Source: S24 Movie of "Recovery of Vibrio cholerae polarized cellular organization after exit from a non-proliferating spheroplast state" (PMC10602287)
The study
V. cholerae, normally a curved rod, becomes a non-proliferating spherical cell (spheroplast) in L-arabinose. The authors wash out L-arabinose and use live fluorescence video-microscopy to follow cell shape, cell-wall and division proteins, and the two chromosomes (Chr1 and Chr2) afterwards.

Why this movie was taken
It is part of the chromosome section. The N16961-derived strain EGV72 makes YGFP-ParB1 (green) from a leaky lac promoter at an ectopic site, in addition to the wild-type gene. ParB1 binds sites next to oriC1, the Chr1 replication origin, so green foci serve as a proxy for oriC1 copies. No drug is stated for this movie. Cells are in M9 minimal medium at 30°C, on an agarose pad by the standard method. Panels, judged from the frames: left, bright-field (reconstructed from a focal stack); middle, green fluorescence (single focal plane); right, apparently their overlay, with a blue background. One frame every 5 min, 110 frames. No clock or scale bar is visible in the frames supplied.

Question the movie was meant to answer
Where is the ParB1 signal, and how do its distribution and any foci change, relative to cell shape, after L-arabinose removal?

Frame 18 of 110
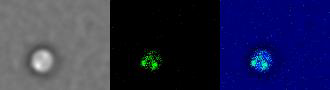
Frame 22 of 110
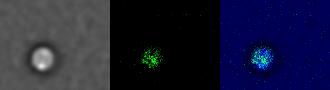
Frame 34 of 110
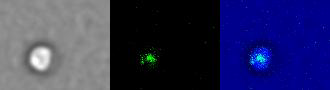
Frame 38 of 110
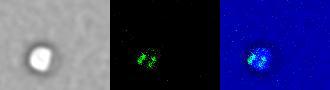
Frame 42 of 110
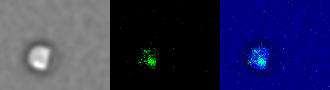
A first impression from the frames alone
A ParB1 site recurs on the side opposite the future pocket and growth axis, possibly a surviving old pole. Seen: a compact YGFP-ParB1 spot recurs at the left margin of the still-round cell (frames 10, 16, 18, 29, 32), before any flat face. The cytoplasm then retracts on the opposite side (from frame 32), the pocket forms there, and the arm later leaves from beyond it. A left focus is seen again at frames 47, 53, 56 and 70, and one occupies the lower-left lobe from about frame 83. Known: in rods HubP and ParA1 hold one oriC1 at the old pole. Inference: the sphere may keep a hidden polarity, with one membrane-anchored origin marking the old pole and the pocket opening at the far side. The notes treated these patches as loosely held and did not link their side to the later axis. The left focus is often lost between frames, so its identity is uncertain.

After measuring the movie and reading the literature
One chromosome origin stays put on round cell
In one round cholera bacterium, one spot marking the chromosome's replication start stays at the same place on the cell edge for most of about three hours, roughly opposite the side that later caves in; whether a leftover cell pole holds it there has not been tested.

The tests that would settle the cause are missing: HubP and ParB1 in one cell, ParB1 without hubP, and angles from many cells. None can be done with these files. What can be measured is one cell.

Vibrio cholerae rods hold the Chr1 origin at a pole through HubP. When L-arabinose makes the rod a sphere, polarity is said to be lost, and the source paper calls ParB1 foci in round cells very mobile. In Movie S24, the only ParB1 movie, one focus does not fit. It sits at the left rim (198 degrees) in 86% of the first 35 frames, with a spread of about one pixel; random rotation of each frame's foci gives 31% at the 95th percentile. Rim intensity there is three times average in frames 9-36. The site moves with the drifting cell and no frames repeat. The partner is looser, but it too revisits a lower site in 54% of frames.

The pocket opens at about 345 degrees, 147 degrees away, and the first arm leaves at -7 to 16 degrees. An angle from one cell could be chance.

Support for a surviving pole is indirect. In the one HubP cell, S28, two immobile rim foci lie about 130-165 degrees from the pocket, and the paper states HubP is never at the periplasmic excess. In both rods of S7 the bulge forms away from one or both poles, though one crescent later turns. Beta-lactam spheres bleb mainly at mid-cell and absorb poles last.

Evidence against generality is as strong. With another oriC1 tag, one of three cells (S25) has a partly held focus opposite the pocket, judged by eye; S23 has none (36% against a null of 46%), and the matP mutant S26 has a marginal site about 100 degrees from the pocket. In S24 the left focus is no longer the brightest rim site after frame 36 in most frames and is dim at frames 58-66, so continuity with the later lobe focus is unproven. A fusion aggregate or chromosome geometry could also hold it there.

So the recurring left focus is real and steadier than first reported. That a static pole marker lies away from the pocket is already in the paper. New is only the static ParB1 focus in one cell, which qualifies 'very mobile'. 'Old pole' is unsupported, as HubP has two foci, and the patch does not appear to direct recovery, since hubP mutants recover normally.

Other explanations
1. oriC1 kept at the rim by nucleoid or cytoplasm geometry, not anchored (about 25%). For: the second focus also revisits one region; in S25 ter1 keeps to the pocket side (309 deg, 50% against null 21%), so whole-chromosome orientation may suffice. Against: about 1 px SD for the left focus.

2. Polar aggregate of the fusion, or ParB1 on pole proteins without DNA (about 20%). For: static, at the rim, absent as a held site in two of three cells with another tag. Against: 78% of spheroplasts carry two chromosome sets and the authors count 2 then 4 foci in this cell, which needs the left one. No DNA label excludes it.

3. Reporter effect: extra YGFP-ParB1 may strengthen anchoring relative to the pMT1 tag (about 7%, untested).

4. Imaging artefact, noise or codec (about 3%): against it are the rotation null, co-movement with the cell and absence of repeated frames.

Separate from the cause: the focus-pocket angle may be chance; within 33 deg of antipodal occurs in about 18% of random draws, so S24 alone cannot link focus side to axis.

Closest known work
Nearest: PMC10602287 (source, opened): same cell; HubP static and away from the periplasmic excess. Differs in calling ParB1 foci mobile and not linking them to HubP in spheres.
PMC9140986 (opened, passages): polar oriC1 needs HubP and ParABS1; rods only.
PMC4401780 (opened, passages): beta-lactam V. cholerae spheres usually bleb at mid-cell and absorb poles last; no origin or HubP.
PMC4091711, PMC8789113, PMC5157956 (search openings only): origin organisation and HubP partners in V. cholerae; ParB anchored at Streptomyces tips.
Left as new: only the measured static ParB1 focus in one spheroplast, against the paper's 'very mobile'. No paper found in seven searches reports it.

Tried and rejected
Codec or duplicate-frame artefact: rejected. Debris outside the cell: unlikely after registration and co-movement. A general rule that one oriC1 sits opposite the pocket: came out against (S23, S26). Automatic pocket angles for S25 and S23 were unreliable (they jump or pick other notches) and not used. First comparison script crashed partway and was rerun.

